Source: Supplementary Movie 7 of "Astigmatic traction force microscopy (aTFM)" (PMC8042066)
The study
The authors combine traction force microscopy with single-frame astigmatic imaging, which reads the 3D position of fluorescent beads from the shape of their image, to measure lateral and vertical forces that living cells apply to a soft gel.

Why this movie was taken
It is one of the live-cell tests of the method. A rat basophilic leukaemia (RBL) mast cell expressing Lifeact-citrine sits on a 10 kPa silicone gel coated with IgE to activate it and carrying 100 nm red beads on its top surface. The movie does not show the cell; it is a computed map of shear stress at the gel surface, obtained by finite element calculation from bead displacements measured relative to the first frame and filtered in time and space. Colour gives stress magnitude from 0 (dark blue) to 0.25 kPa (dark red). Black arrows are overlaid; the supplied text does not define them, but they probably show the direction of shear stress. Single panel, 100 frames, 1 s apart, clock printed at top. The legend states a 5 µm scale bar, but none is evident in the frames seen.

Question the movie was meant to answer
Where, how strongly and in which direction does an RBL cell apply shear stress to the gel during activation, and does this change over time?

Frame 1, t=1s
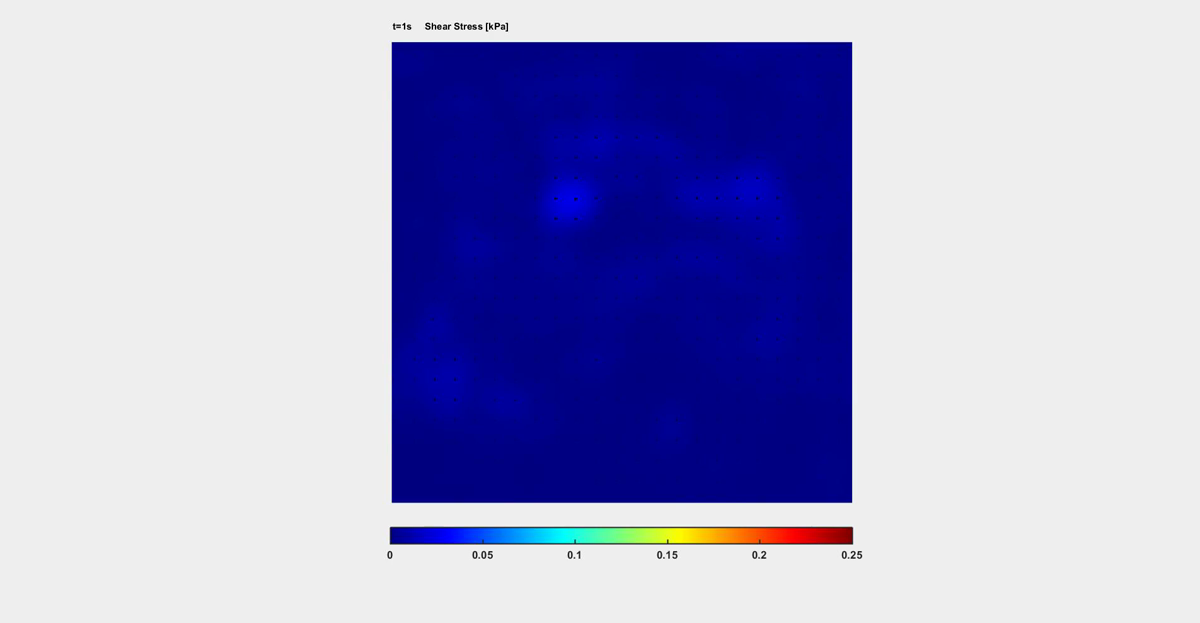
An RBL mast cell is gripping a soft 10 kPa gel through IgE fixed to its surface. From other work, the cell's FcεRI receptors bind the IgE, and when surface-bound ligand clusters them, Lyn and Syk kinases start a cascade that raises calcium, drives granule release and remodels cortical actin. The cell then spreads and ruffles, with actin polymerisation pushing the edge outward while retrograde actin flow and myosin II pull back on receptor and integrin contacts. Those contacts pass the force to the gel, whose beads shift with it. The experiment asks where, how hard and in which direction the activated cell shears the gel, second by second.

At 1 s the cell has added almost no shear: most of the surface is near zero, with a few patches, the strongest about 0.03 kPa, and the arrows too short to give a direction. This is expected, because displacements are measured from this first frame, so any tension the cell already holds is subtracted. The map therefore shows change in traction, and the cell need not be relaxed. The faint patches may be early pulling spread into this frame by the time filter, or bead-tracking noise; only persistence or growth would favour contact sites. The cell's outline cannot be placed from this map.

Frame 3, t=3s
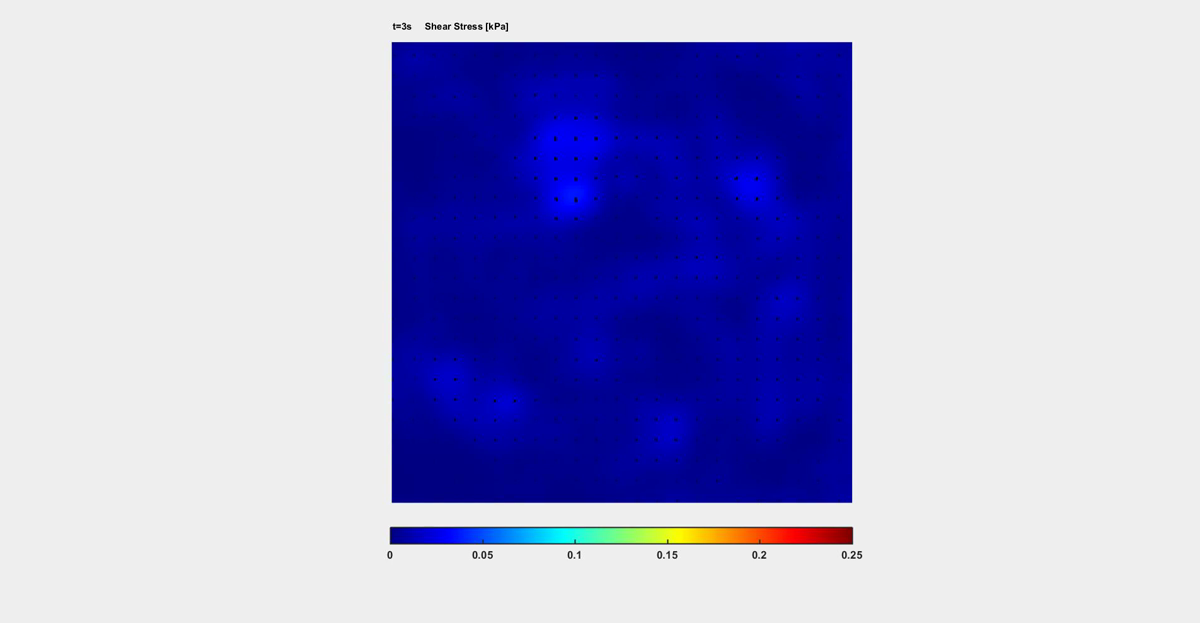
The RBL cell is probably beginning to change its pull on the gel at several separate sites, rather than tightening evenly. The strongest site rises from about 0.025 to 0.04 kPa by 2 s and then eases slightly, while shear builds just beside it and merges into one larger loaded area. Across the map, a stretched-out patch condenses into a compact spot near 0.03 kPa, and weaker sites strengthen slightly.

Staying in place while growing favours adhesive contacts over random bead noise, though weakly, because the time filter makes neighbouring frames resemble each other. In the authors' companion displacement film, apparently of the same cell, the gel has moved by less than about 30 nm anywhere, so tracking error still matters. If real, small contacts are probably coupling to flowing actin one by one. The arrows remain too short to show whether these sites pull against each other, as force balance would require.

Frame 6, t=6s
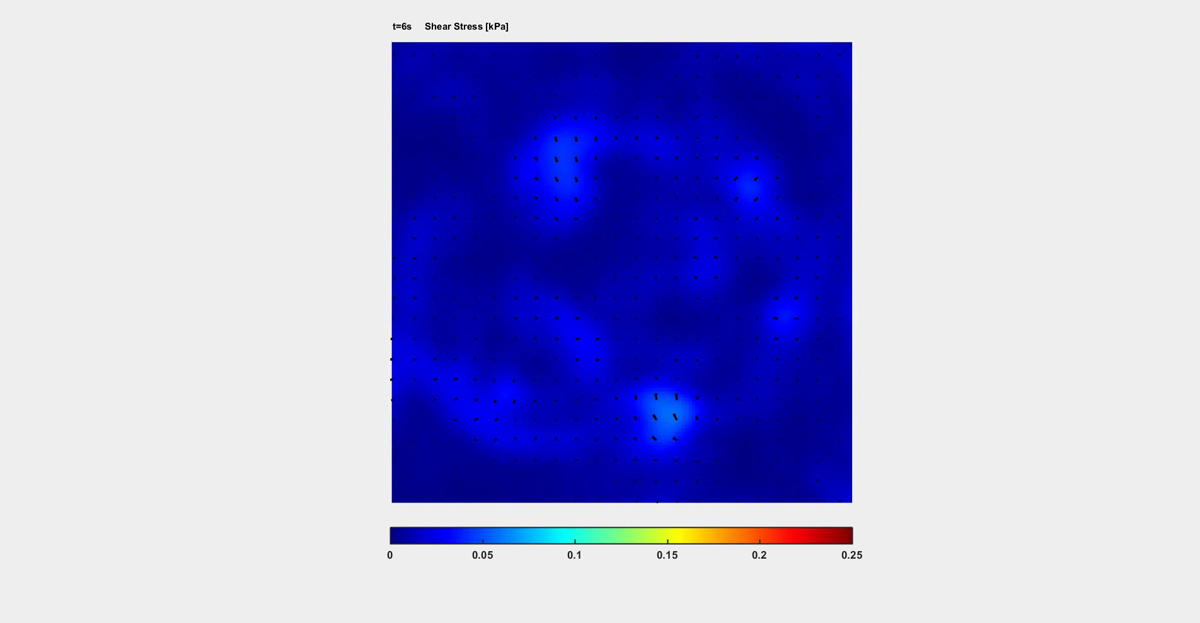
The RBL cell is now loading the gel at a rough ring of sites around a weakly stressed middle, which probably marks the outer part of its contact zone. The lower site strengthens fastest, from about 0.02 to 0.055 kPa, with the steepest rise in the last second, and overtakes the upper-left site, which creeps up to about 0.04 kPa. Two sites on the right reach about 0.03-0.04 kPa, and a weak arc links the lower-left sites to the lower one.

The longest arrows now lie roughly along lines toward the ring's centre. That fits flowing actin dragging peripheral contacts inward from several sides, which would balance forces, but the heads are barely readable, so relaxing an earlier pull would look similar. Shared geometry and sustained growth make random bead noise less likely at the strongest sites. Unequal rates suggest each contact engages the actin network on its own schedule, probably as adhesion bonds strengthen locally.

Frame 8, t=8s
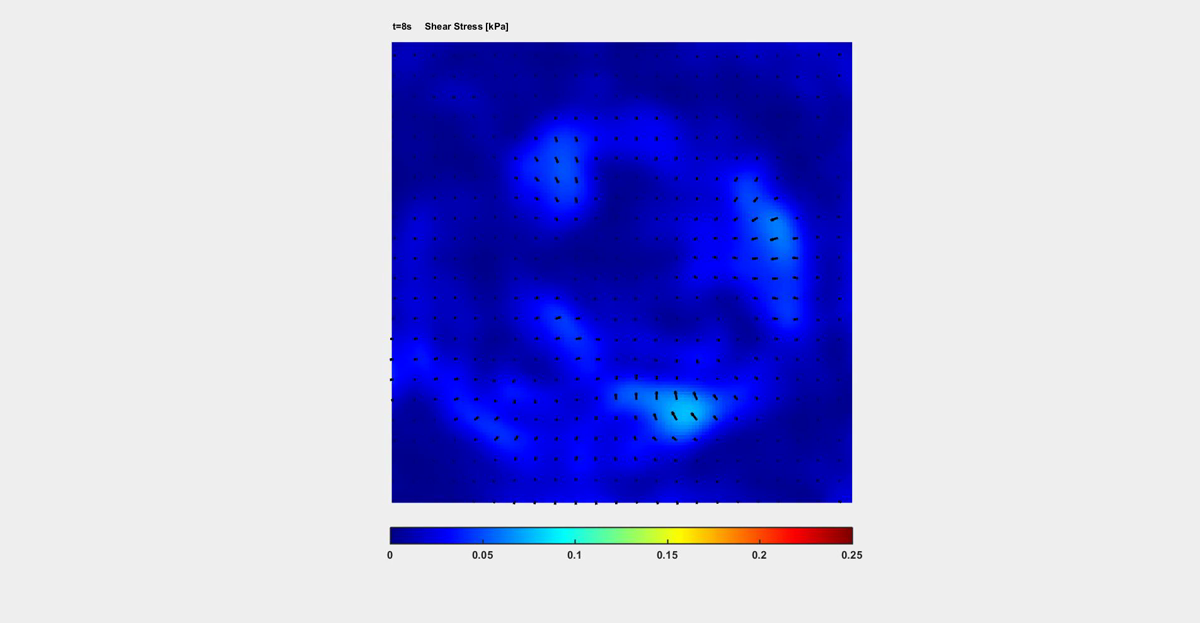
The RBL cell is pulling harder and now loads stretches of its contact rim rather than isolated spots, most abruptly in the last second. On the right, two weak sites still separate at 7 s join into one arc, and the peak, about 0.06 kPa, lies in the formerly quiet gap between them. The lower site climbs to about 0.075 kPa and spreads sideways along the rim, while the upper-left site reaches 0.05 kPa.

The longer arrows now have their heads toward the middle at the lower and right sites, which favours inward pulling over relaxation of an earlier pull. In the companion actin film, apparently of the same cell, these sites lie near the cell edge. Neighbouring contacts probably share one actin network, so faster retrograde flow can load them together; the spatial filter could also blend separate contacts, and a gap filling in one second may partly reflect bead tracking. This tempers my idea that each contact follows its own schedule: timing seems to be shared locally but to differ between sectors. An inner patch also strengthens from about 0.03 to 0.045 kPa, so force is not confined to the rim.

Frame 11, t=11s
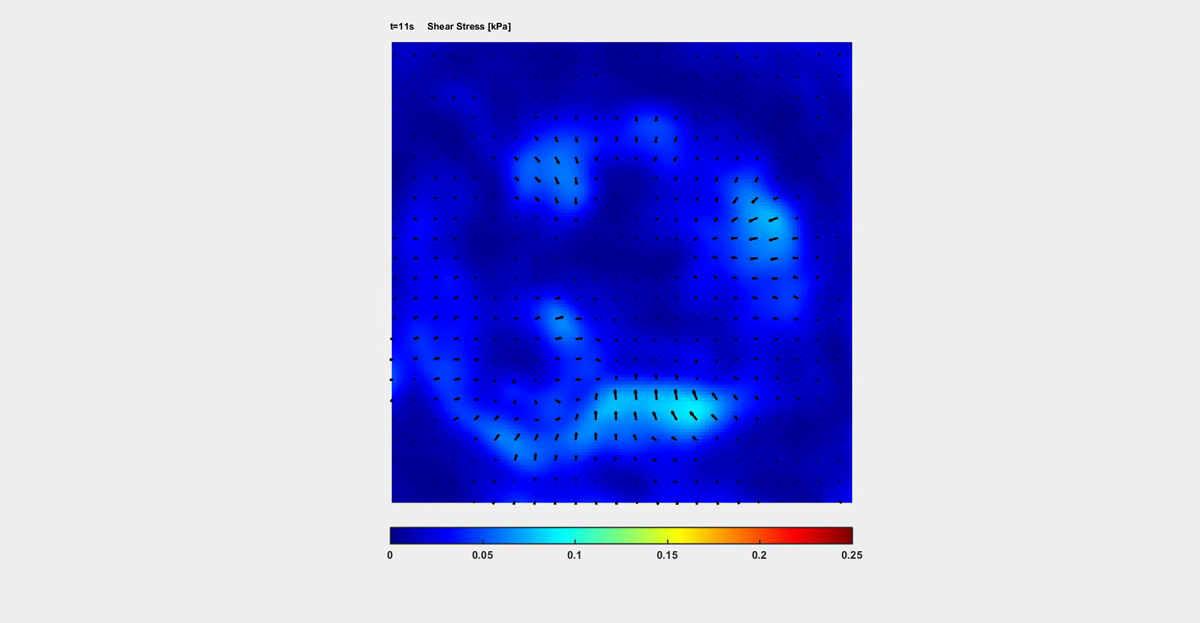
The RBL cell is pulling inward on the gel around almost its whole contact zone, mostly by bringing more of the rim under load. The lower peak rises only slightly, to about 0.09 kPa, and nearly levels off after 9 s, while the rim beside it climbs from about 0.05 to 0.075 kPa and links with a strengthening lower-left arc. The right arc reaches about 0.075 kPa, the upper-left site rises to near 0.06 kPa, and a weak new site appears along the top.

Arrows now converge from the lower, left, upper-left and right sectors, strengthening the case for opposing pulls balanced through a shared actin network. The cell itself is not shrinking: in the companion actin film, apparently of the same cell, its edge is moving outward. So the inward pull is probably drag from actin flowing back from a spreading edge, engaging neighbouring contacts as the first ones approach a limit on load. Filtering may still blend separate contacts.

The inner patch jumps to about 0.06 kPa by 9 s, then holds, pulling the same way as the left rim; it may be a second row of contacts behind that edge.

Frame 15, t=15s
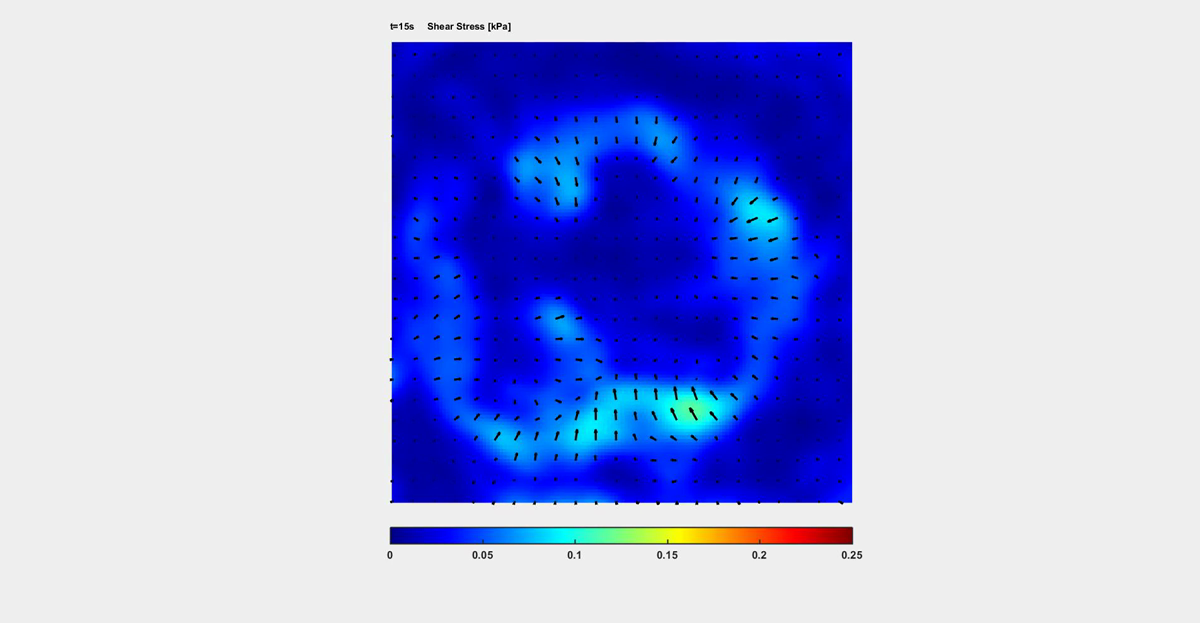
The RBL cell extends its inward pull around most of its rim and then strengthens it. By about 13 s the upper-left and top sites join into one inward-pulling arc at 0.06-0.07 kPa, and the right arc extends down toward the lower one. The left rim strengthens to about 0.05 kPa. Mainly in the last second, the lower peak then jumps to about 0.11 kPa, and the second lower site and the right peak reach about 0.09 kPa.

This renewed rise shows that the earlier levelling at the lower site was a pause, not the load limit I suggested.

The strongest sites gain load while staying in place, and in the companion actin film the edge is still advancing, so anchored contacts resisting inward actin flow fit better than a retracting edge. In T cells spreading on gels, such peripheral loading depended on actin dynamics and not on myosin II contractility (PMC6426652); the same may hold here. Near-simultaneous gains in opposing sectors suggest faster flow or better coupling around the edge, although the time filter limits the timing. The middle stays almost unsheared, the inner patch barely changes, and a gap remains at the upper left, where the actin film shows a notch in the cell outline.

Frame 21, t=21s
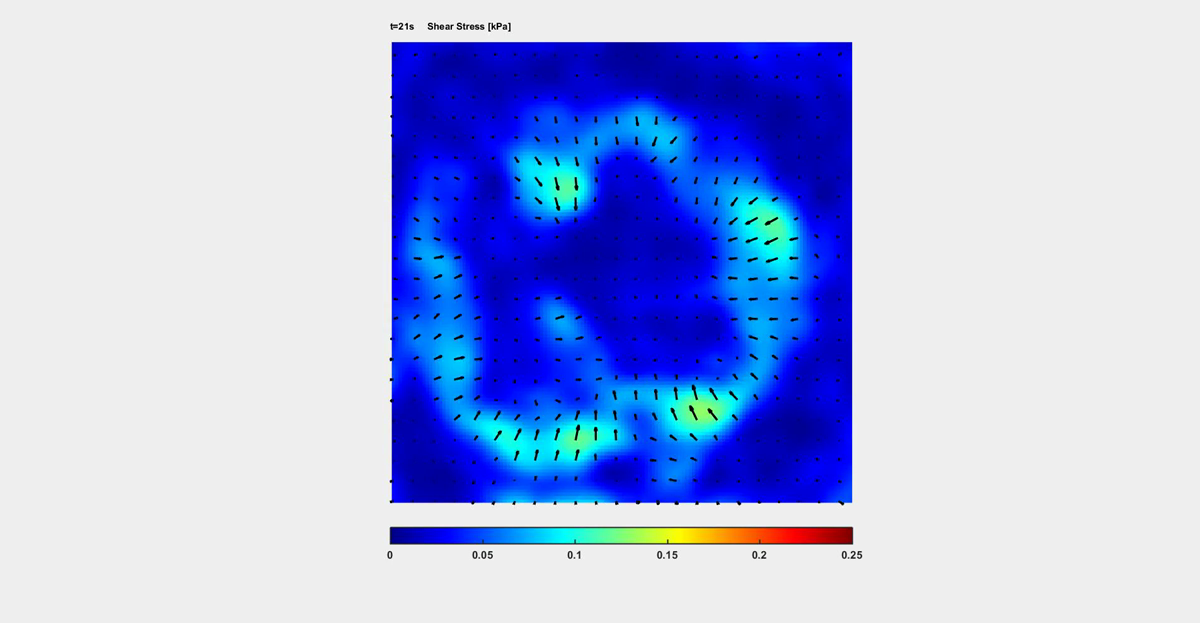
The RBL cell is spreading its inward pull more evenly around the rim as lagging sectors catch up. The upper-left site rises from about 0.07 to 0.115 kPa, pulling down and inward against the lower-right site, which gains only slightly, to about 0.13 kPa. The right peak reaches about 0.115 kPa, the left rim climbs steadily from 0.05 to about 0.075 kPa, and the top arc gains modestly. Opposed sectors rising together support load shared through one actin network, although lateral force balance requires some matching of pulls anyway. Flow from the still-advancing edge in the companion actin film is the likeliest driver; in other RBL cells little myosin II reached the contact during spreading (PMC6405992).

Local contacts still behave differently. The second lower site climbs to about 0.115 kPa, mostly after 18 s, and its peak shifts slightly outward, while the stretch joining it to the lower-right site weakens to about 0.05-0.06 kPa. Contacts there may be slipping and passing load to stronger or newer neighbours; tracking error could contribute. The inner patch holds near 0.07 kPa and the upper-left gap persists, so tension is not transmitted equally everywhere.

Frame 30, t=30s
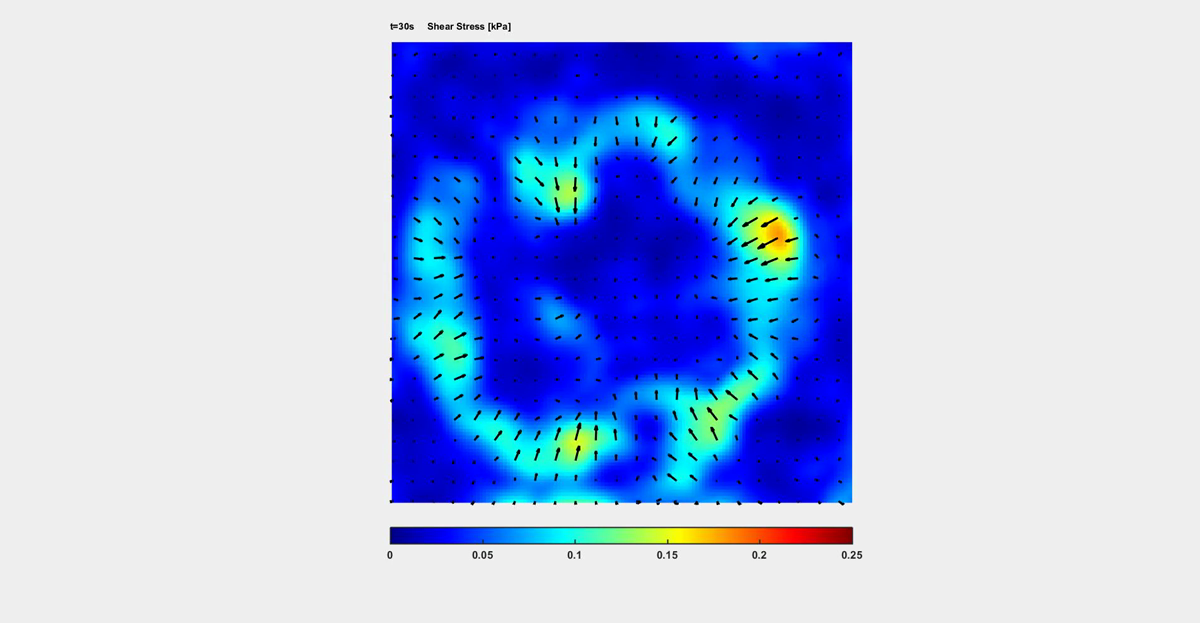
The RBL cell is now concentrating load at one contact region while the rest of its rim gains more modestly. The right-hand site stays in place and climbs from about 0.115 to 0.18 kPa, mostly after 25 s, making it the strongest point so far. The upper-left and second lower sites rise to about 0.13-0.14 kPa by 23-24 s and then nearly hold. The left rim reaches about 0.11 kPa late on, pulling roughly against the right side. Unequal gains suggest that whole-cell flow is not the only control: the right contact may be recruiting more linkages to actin, perhaps through talin and vinculin.

The lower-right contact zone redistributes instead. Its peak stays near 0.13 kPa, but the load stretches outward and along the rim toward the right arc, while the gap beside the second lower site weakens further. The companion actin film, apparently of the same cell, shows the edge advancing in that sector, so new peripheral contacts are probably engaging as inner ones slip. My picture of strong sites staying fixed does not hold here.

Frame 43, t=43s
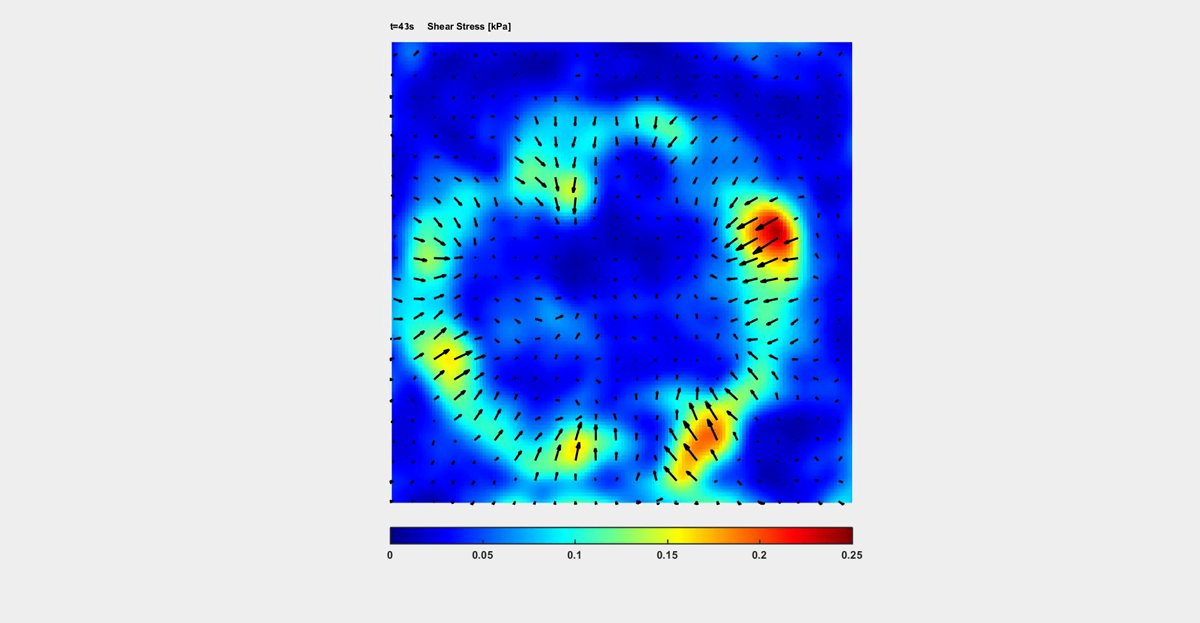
The RBL cell first loads its right-hand contact, then builds tension at other rim sectors as that one slows. The right site climbs from about 0.18 to 0.23 kPa by 37-39 s and then gains little, perhaps because its actin linkages are slipping as fast as they form, or because actin flow is slowing under the load; the earlier pause elsewhere makes a true limit uncertain.

The lower-right zone rises from about 0.13 to 0.19 kPa, fastest after 39 s, with its load now concentrated in the outer band while the inner bridge weakens. Outer contacts there have therefore probably matured rather than merely taken over load. The lower-left site reaches about 0.16 kPa, pulling almost directly against the right site, as force balance favours.

The upper-left site holds and the second lower site gains only slightly, so tension is not rising equally everywhere. The left rim extends into the upper-left gap, which narrows; in the companion actin film the notched edge there is advancing, so late engagement of new contacts is likelier than permanently missing ones. The inner patch weakens slightly and spreads.

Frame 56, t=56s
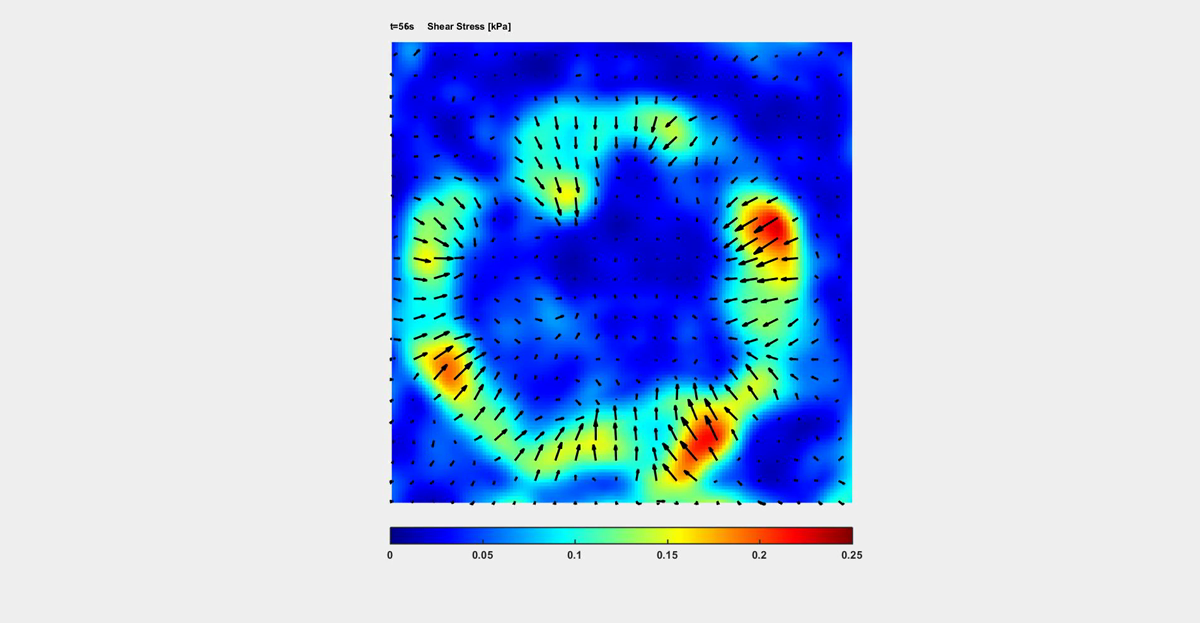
The RBL cell's strongest contact reaches its highest load and then drops a little, while its neighbours take more. The right-hand peak rises to about 0.245 kPa at 50 s, falls by roughly a tenth in about a second, and then stays near 0.225 kPa. A partial loss of linkages fits, but the companion displacement film shows no matching step in the gel, so tracking or filtering may contribute. The arc below holds or gains modestly. The lower-right site climbs to about 0.215 kPa, the lower-left to 0.19 kPa and the left rim to 0.15 kPa, so opposed sectors still strengthen together.

After about 52 s, the second lower site's load spreads sideways, its peak easing to 0.15 kPa, and the neighbouring gap rises to about 0.1 kPa, all pulling inward. In the companion actin film the cell edge at that gap starts advancing again at about this time, so fresh contacts probably couple to actin there, although spatial filtering could join nearby sites.

The upper-left peak and top arc gain modestly. The upper-left gap widens again, so coupling there is weak or short-lived so far.

